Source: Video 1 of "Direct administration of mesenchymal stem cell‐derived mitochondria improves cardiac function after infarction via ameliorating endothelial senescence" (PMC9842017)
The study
The authors isolate mitochondria from human bone marrow mesenchymal stem cells, inject them into mouse hearts after infarction, and add them to cultured human umbilical vein endothelial cells (HUVECs) to test their effects.

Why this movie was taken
It is a live view of HUVECs cultured with the isolated mitochondria. HUVECs are labelled with cell trace green. Mitochondria were labelled with MitoTracker Red in the donor cells before isolation; no donor cells are described as being added. No stress treatment is mentioned for this movie. One merged green and red field, Leica DMi8 inverted microscope, 37°C, 5% CO2. The methods give 24 h of culture during imaging; the frame interval is not stated. The file has 48 frames. The printed clock starts at zero but shows a negative, unusable time in the last frame. Scale bar 25 µm.

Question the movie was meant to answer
Where is the red signal relative to the green cells, and does this change over time?

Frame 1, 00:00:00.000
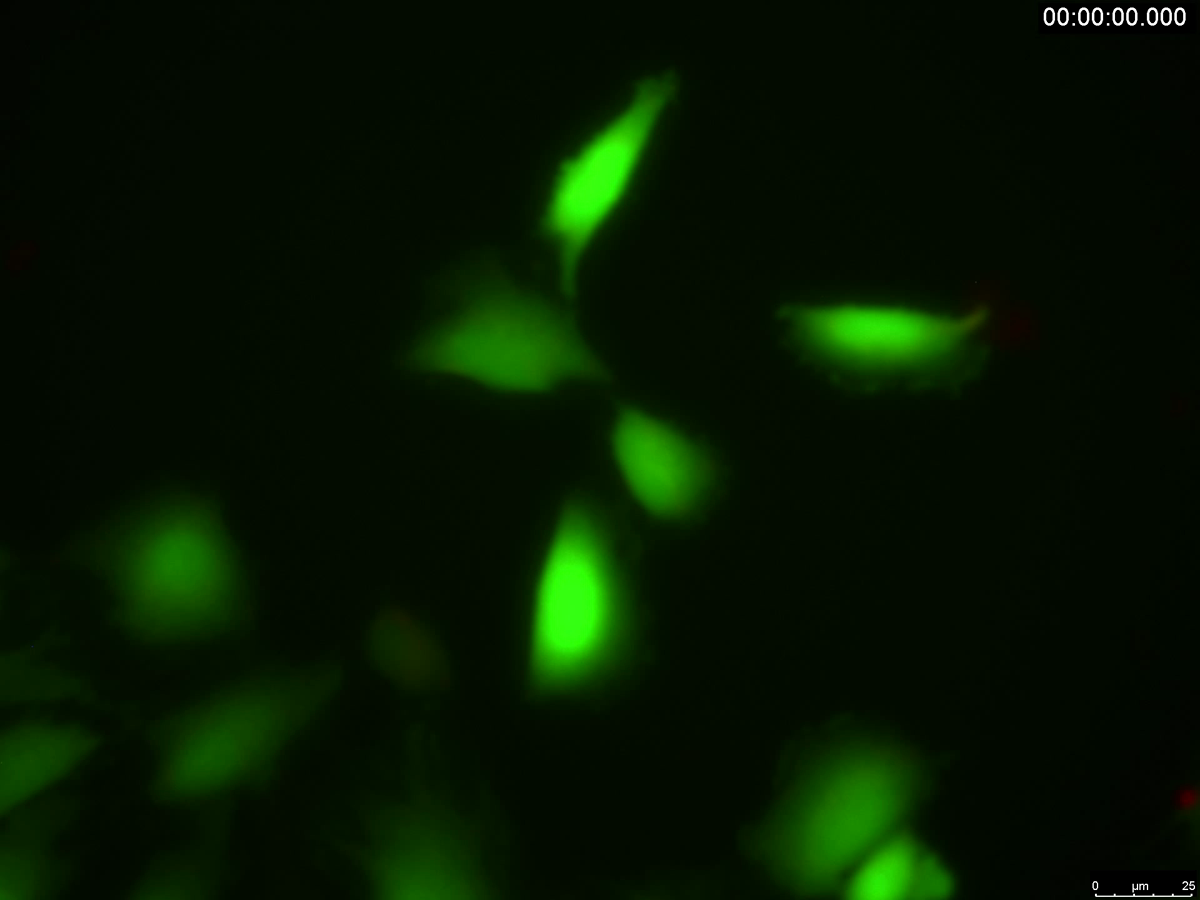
The HUVECs are endothelial cells from the umbilical vein, plated here at low density on a flat surface. They are attached and spread, with spindle or teardrop bodies, and some have tapered processes reaching toward neighbours, so they have room to crawl and have not formed a closed monolayer. CellTrace fills each cell body; its uneven brightness probably reflects differences in dye loading, cell thickness and focus.

The other partner is mitochondria taken from human mesenchymal stem cells, stained with MitoTracker before isolation. Outside a cell they lack their normal cytoplasmic supply of substrates and ADP, and must drift or settle to reach a HUVEC. In other cell types, free mitochondria can be taken up by macropinocytosis or other endocytosis. The experiment asks whether MitoTracker signal comes to associate with these cells.

At the start, there is little such association. MitoTracker signal is sparse: a compact spot lies far from the central cells, and a diffuse patch sits just beyond one tip of the isolated elongated cell, whose tip shows some overlap. A dim rounded body near the teardrop cell carries weak mixed signal. The central cells show no distinct MitoTracker particles. Widefield overlap cannot separate surface contact from uptake, and MitoTracker dye can also leak.

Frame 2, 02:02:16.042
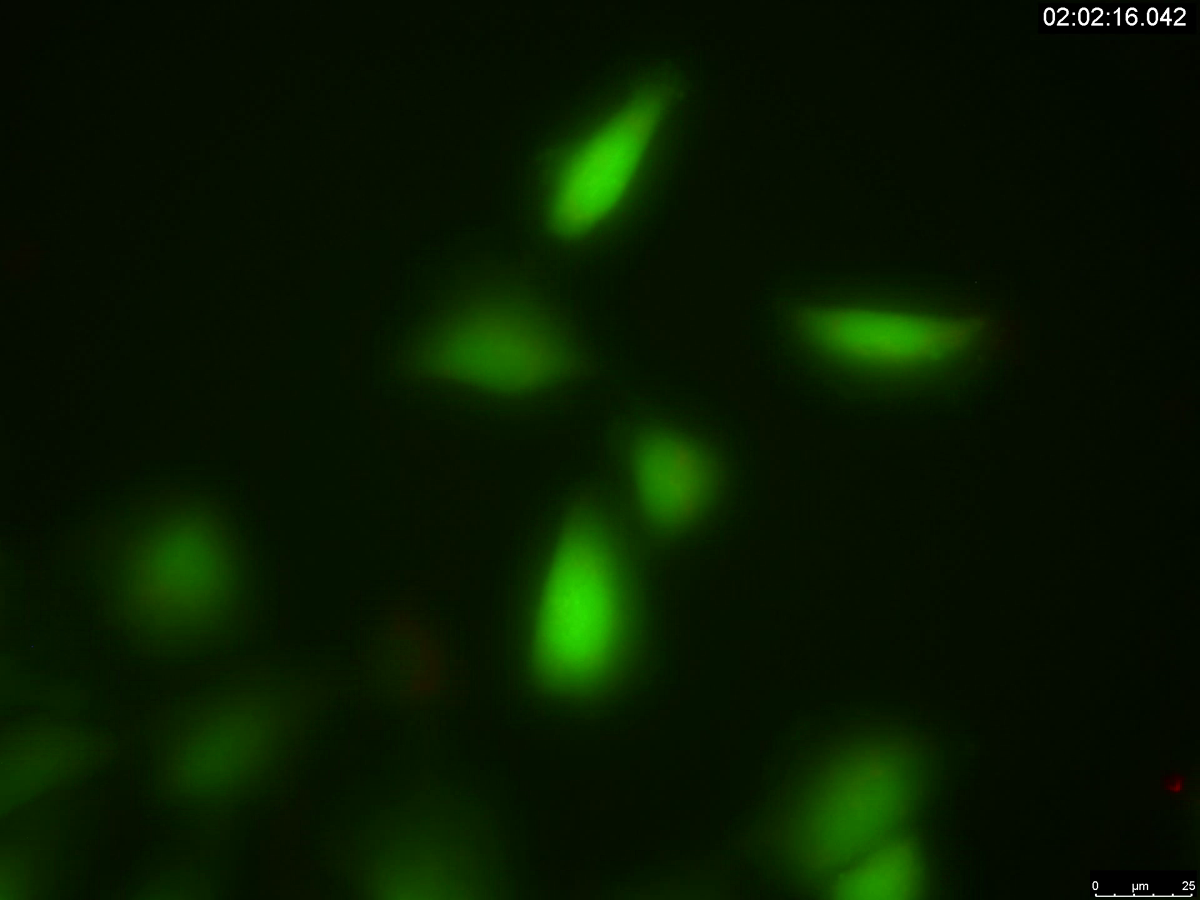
The HUVECs largely hold their ground over these two hours, and a little MitoTracker signal now lies over all of them. The small central cell is the clearest case: a faint streak overlaps its body on the side where there was only a trace at its edge before. Weaker signal edges the nuclear area of the upper spindle cell, the isolated elongated cell, whose neighbouring diffuse patch has faded, and the dim body near the teardrop cell. CellTrace has also dimmed, probably from bleaching and defocus, which makes weak MitoTracker signal easier to see in the merge. However, the MitoTracker gain remains in the HUVECs measured after CellTrace crosstalk is allowed for, so the rise in association is real though small. It could be settled mitochondria sticking to the membrane, early endocytosis or leaked dye; its appearance in every measured cell at once already hints at something that diffuses.

The small central cell is also slightly rounder and about 4 µm farther from its neighbour, with only a faint taper left between them. That may be partial retraction, but focus has softened throughout, and the lost tail of the upper spindle cell may be a focus effect too. The distant compact MitoTracker spot has barely moved and remains unassociated with any visible cell.

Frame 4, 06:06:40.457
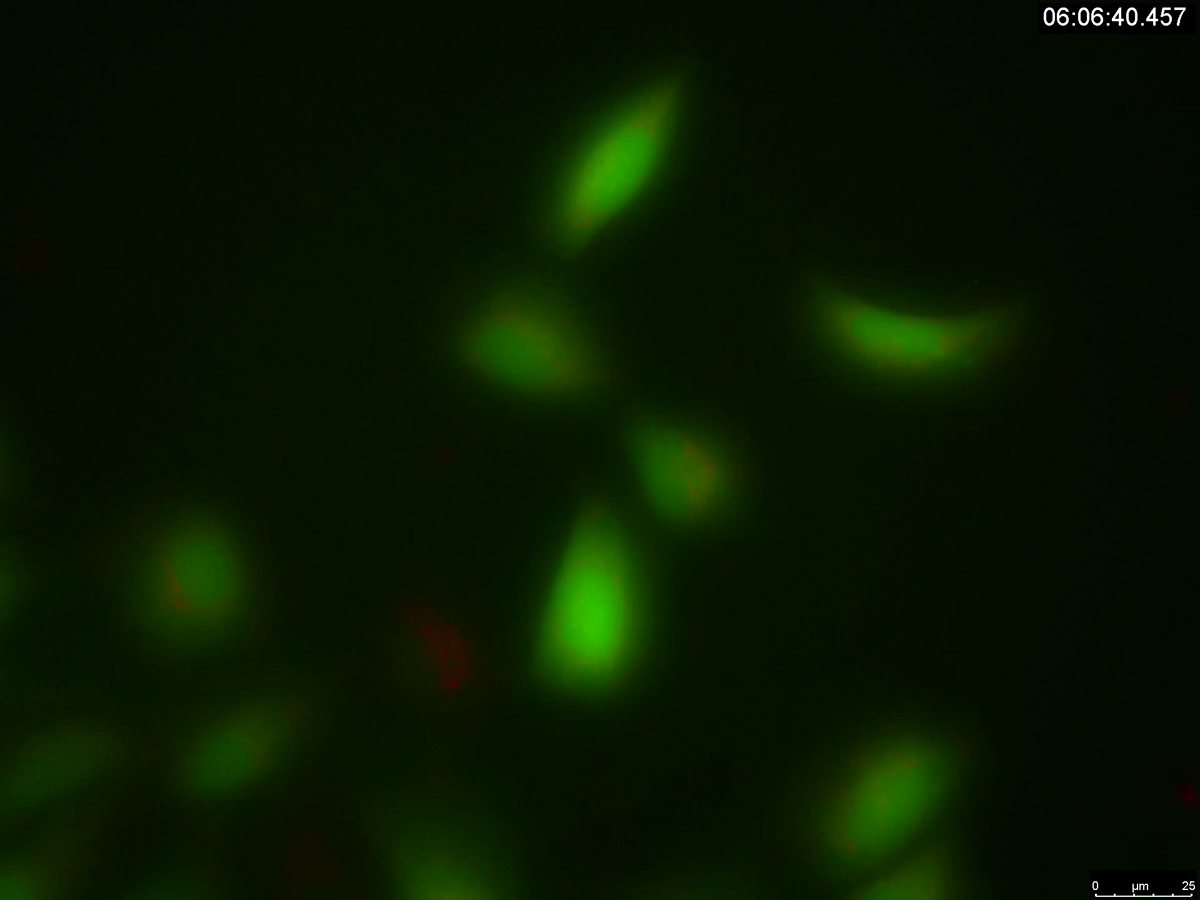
The HUVECs are accumulating MitoTracker signal, and it builds gradually across these four hours rather than arriving in one event. In the small central cell the earlier streak becomes a crescent beside a clearer central area, probably the nucleus. Similar signal lines the nuclear area of the upper spindle, elongated, broad and teardrop cells and one side of the rounded cell. This off-centre pattern fits donor mitochondria internalised and carried toward the perinuclear region, but also dye leaking from them and staining the HUVECs' own mitochondria. Each of eight cells measured at least doubles its MitoTracker signal, and by the end most differ by little more than a tenth. Chance capture of sparse particles should vary more from cell to cell, so this evenness favours leakage.

Unmasking by CellTrace dimming does not explain the gain, because the dim body near the teardrop cell, which has little CellTrace, rises in step with the others; changing focus may contribute to the sharper detail.

The cells remain attached and motile: the broad cell left of centre draws in its outer tip, the elongated cell bows, and the upper spindle regains a tapered lower end. The distant spot shifts by only a few micrometres, first one way and then back, so it is not approaching a cell.

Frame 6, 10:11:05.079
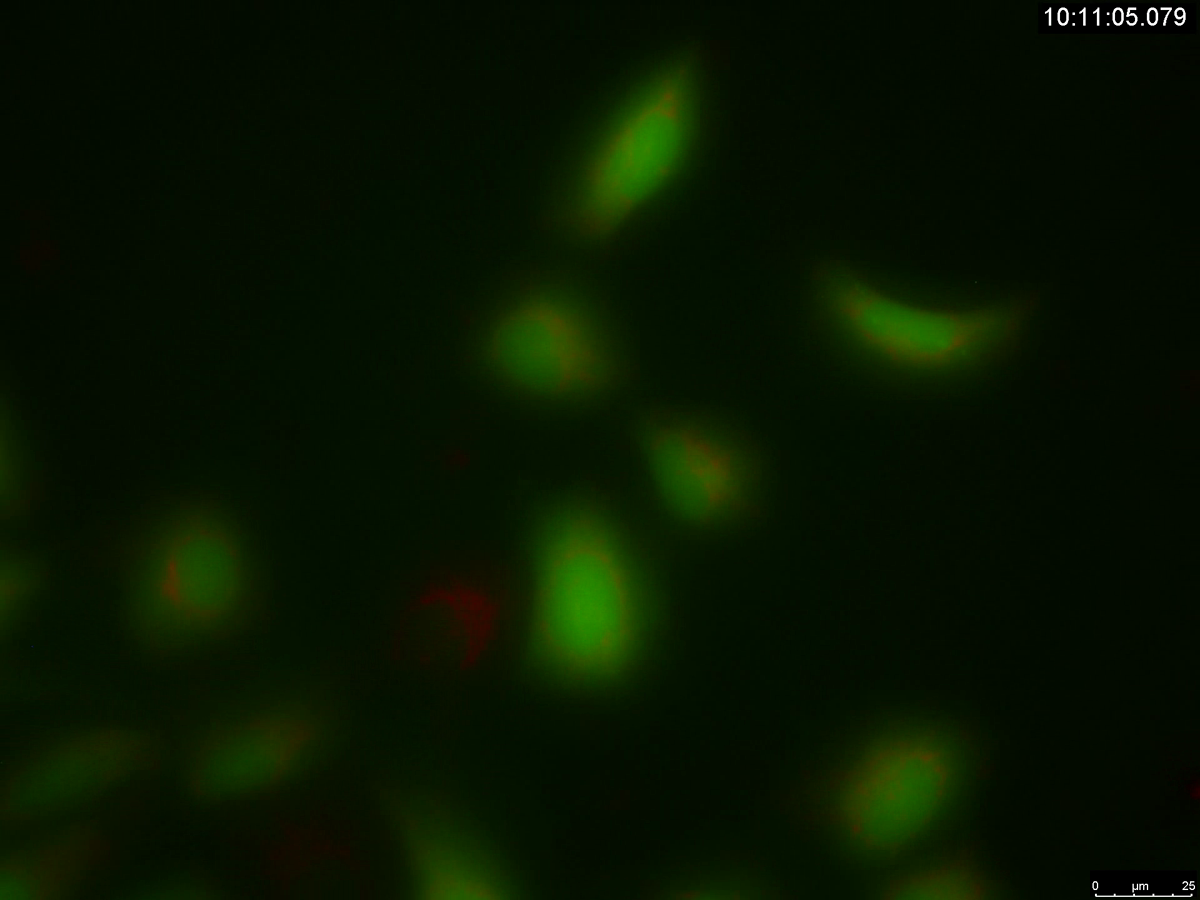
The HUVECs now hold their MitoTracker signal in a more ordered way, gathered around the nucleus. In the broad cell left of centre, a faint rim grows over these four hours into a crescent along one side of a smooth oval, probably the nucleus. The small central cell keeps its crescent, and the lower-right and teardrop cells gain signal in fine lines around their central areas. Endothelial mitochondria normally cluster here, so this fits internalised donor mitochondria moved inward along microtubules, or leaked dye lighting the HUVECs' own network. The gain is slower now, roughly a third to two fifths, and is again shared by all the measured cells, which suits a dye approaching saturation. Further CellTrace dimming exaggerates it in the merge.

The dim body beside the teardrop cell now shows a thready arc around a dark centre, so it is probably a whole cell with little CellTrace. It began faint and has gained MitoTracker at about the HUVECs' rate, whereas a carried-over donor cell should have arrived bright; a poorly labelled HUVEC is therefore more likely. It has moved closer to the teardrop cell, which has pulled in its pointed end, while a cell at the lower edge extends a taper.

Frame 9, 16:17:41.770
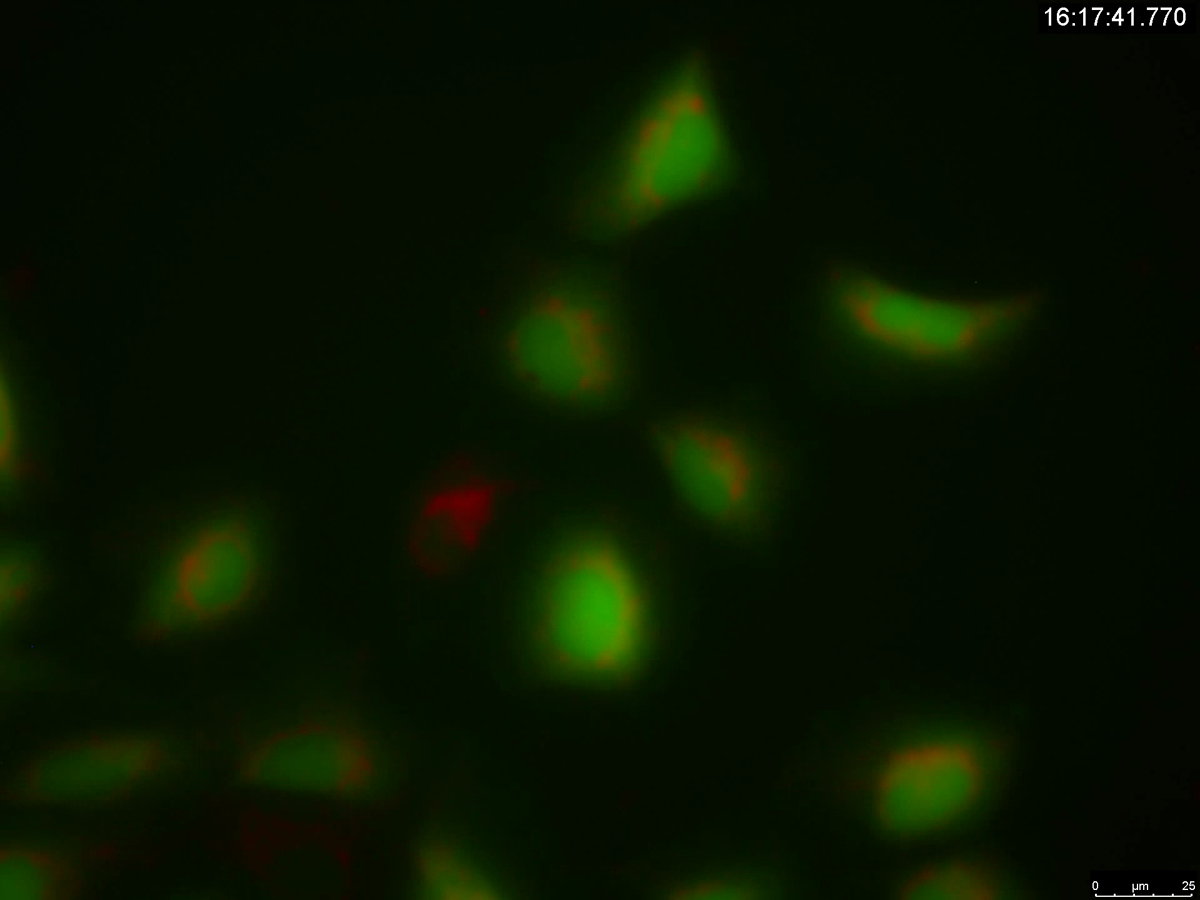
The HUVECs keep their MitoTracker signal beside the nucleus as they change shape, so it now behaves like part of each cell rather than loose surface debris. Crescents flank smooth, MitoTracker-poor nuclei in nearly every cell, including the upper spindle cell, which broadens into a triangle. In the sharpest view, near 12 h, the flatter HUVECs show branching, threadlike networks reaching out from the nucleus, the form of a cell's resident mitochondria. That favours leaked dye in the HUVECs' own mitochondria, or donor mitochondria already fused with them. Much of the apparent gain is sharper focus: the networks sharpen, blur and return within these six hours, while total signal per cell rises only by about a fifth on average.

The CellTrace-poor cell beside the teardrop cell clearly migrates. It first spreads a faint extension toward the space between the teardrop and broad cells, then its body follows by roughly 25 µm, mostly in the last four hours. Its mitochondria lie ahead of the dark nucleus, as in many crawling cells, perhaps supplying ATP to the front. Its MitoTracker peak nearly doubles but its total rises by only about half, so compaction explains part of the brightening. A second, similar network with little CellTrace comes into view near the lower edge.

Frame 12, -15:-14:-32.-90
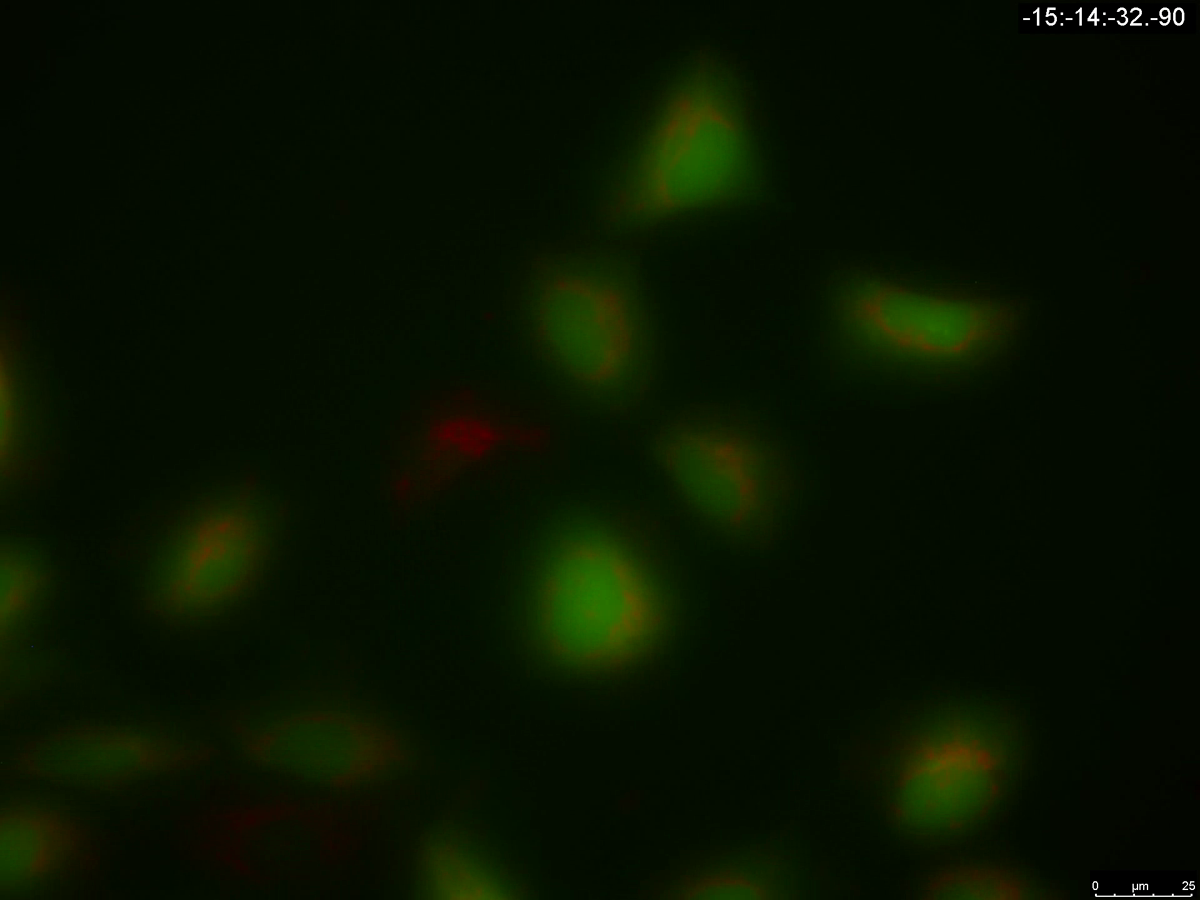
The HUVECs have stopped visibly gaining MitoTracker signal and now mainly keep and reshape what they have. Crescents stay against the nucleus as the broad and upper cells shift by several micrometres and the elongated cell draws in its outer tip. Both labels dim and recover with focus, so the final fading does not show mitochondrial loss or depolarisation. The plateau fits either slowing uptake or leaked dye that has equilibrated.

The CellTrace-poor cell keeps migrating, advancing about 20 µm toward the broad cell; the printed clock has failed, so its speed is unknown. It stretches into a polarised shape, with a narrow process reaching toward the gap between the broad and small central cells, a thin tail behind, and mitochondria compacted between them. It does not visibly pass signal to a neighbour. The second faint MitoTracker ring around a dark centre, near the lower edge, is probably another such cell. The migrating cell filled with MitoTracker alongside the HUVECs and has now stopped gaining with them, so a poorly labelled HUVEC fits it better than a stained donor cell; the second cell is less certain. This movie cannot prove either identity, or internalisation.

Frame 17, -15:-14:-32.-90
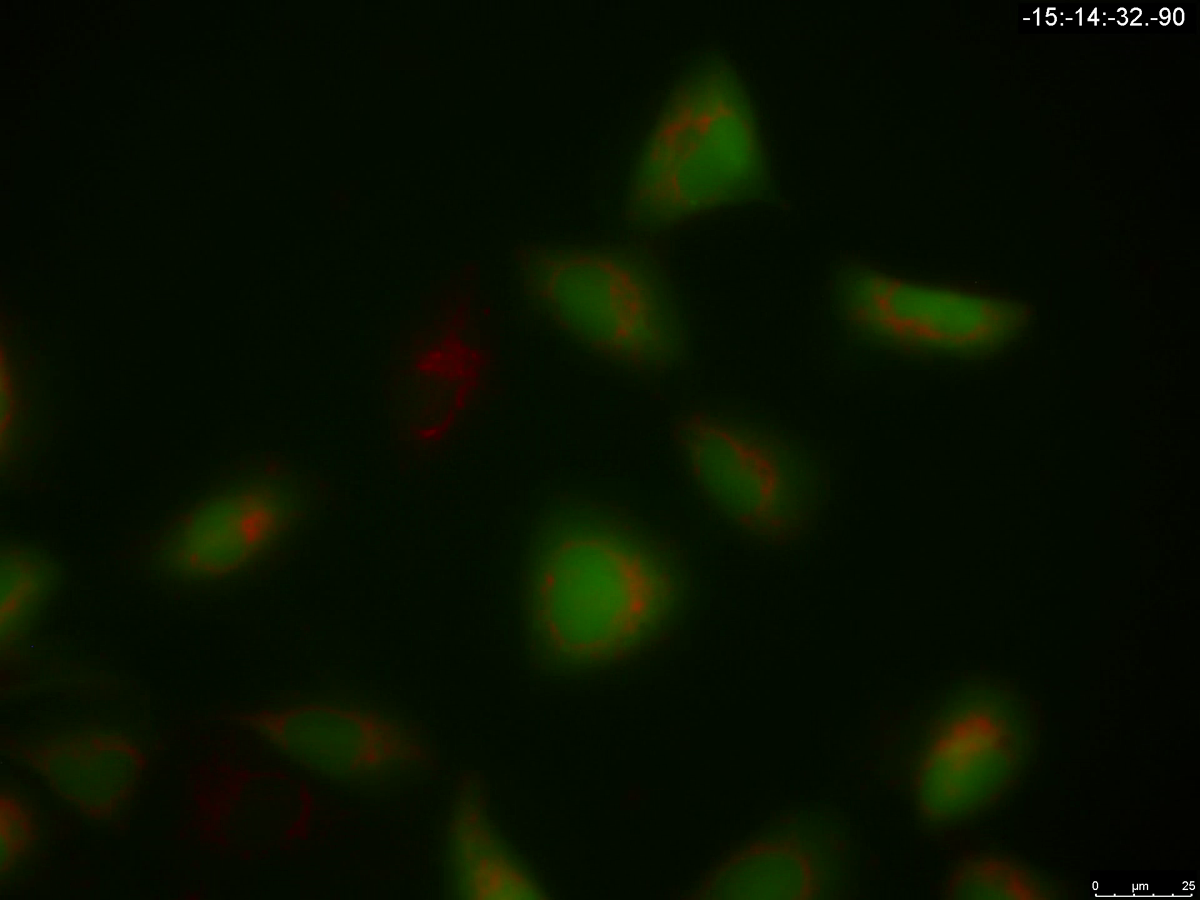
The CellTrace-poor cell changes course. It swings its narrow front away from the gap between the broad and small central cells, then advances roughly 15–20 µm past the broad cell's outer side. Most of the turn comes early. The tail then shortens, while the mitochondria stay massed ahead of the dark nucleus with a strand curving back beside it. The front probably rebuilt its actin protrusion on a new side; contact-guided repulsion is possible, but no contact is visible. The stuck clock prevents a speed estimate.

Among the HUVECs, the small oval cell behind it gathers a loose patch of MitoTracker signal into a compact cluster at one nuclear pole, probably by microtubule transport, while the broad cell lengthens. Its total signal barely changes, so this is rearrangement rather than uptake.

Sharper focus again shows branching threads in several HUVECs, and a similar network in the second CellTrace-poor cell, supporting its being a whole cell. Isolated mitochondria are usually fragmented, so such networks favour dye staining resident mitochondria, or donor mitochondria fusing with them, over stored particles alone.

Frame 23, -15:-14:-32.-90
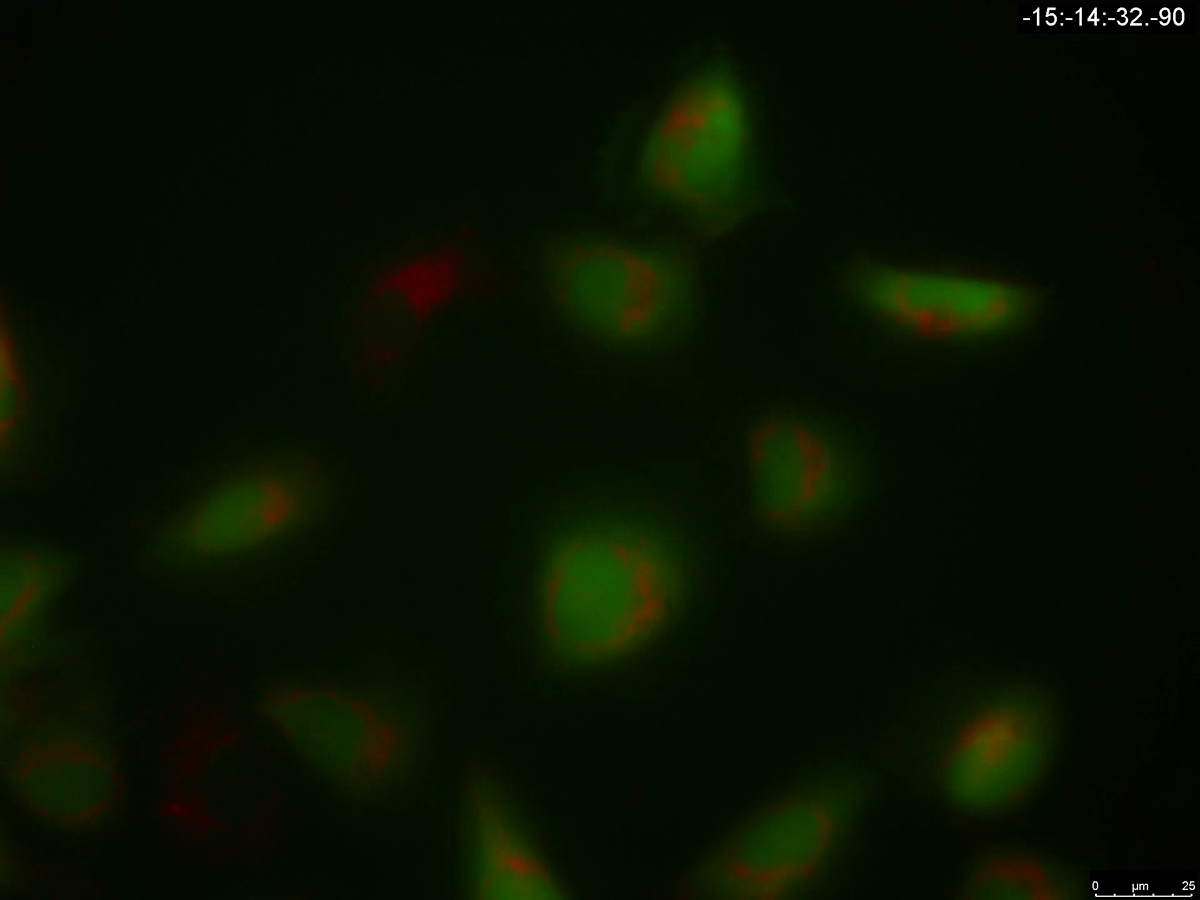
The small central HUVEC releases its rear and moves away from the broad cell. Its pointed end stays anchored while the body creeps forward, then in the last step it is drawn in and the cell rounds up, roughly 13 µm from where it began. This is probably myosin-driven contraction pulling the trailing adhesions free. Its mitochondrial crescent travels with it, on the nucleus's leading side. The broad cell also rounds, losing its outer point, while the upper HUVEC spreads a thin, faint sheet, probably an actin-driven lamella.

The CellTrace-poor cell keeps its new heading, advancing about 20 µm. Its strand of mitochondria beside the nucleus is drawn early into a dense mass ahead of it, leaving a faint remnant at the tail. Its total MitoTracker signal stays nearly level throughout, so it is repacking the mitochondria it has rather than gaining more.

The HUVECs show no clear further gain or transfer between cells; MitoTracker-labelled mitochondria move as part of each cell, which still does not reveal their origin.

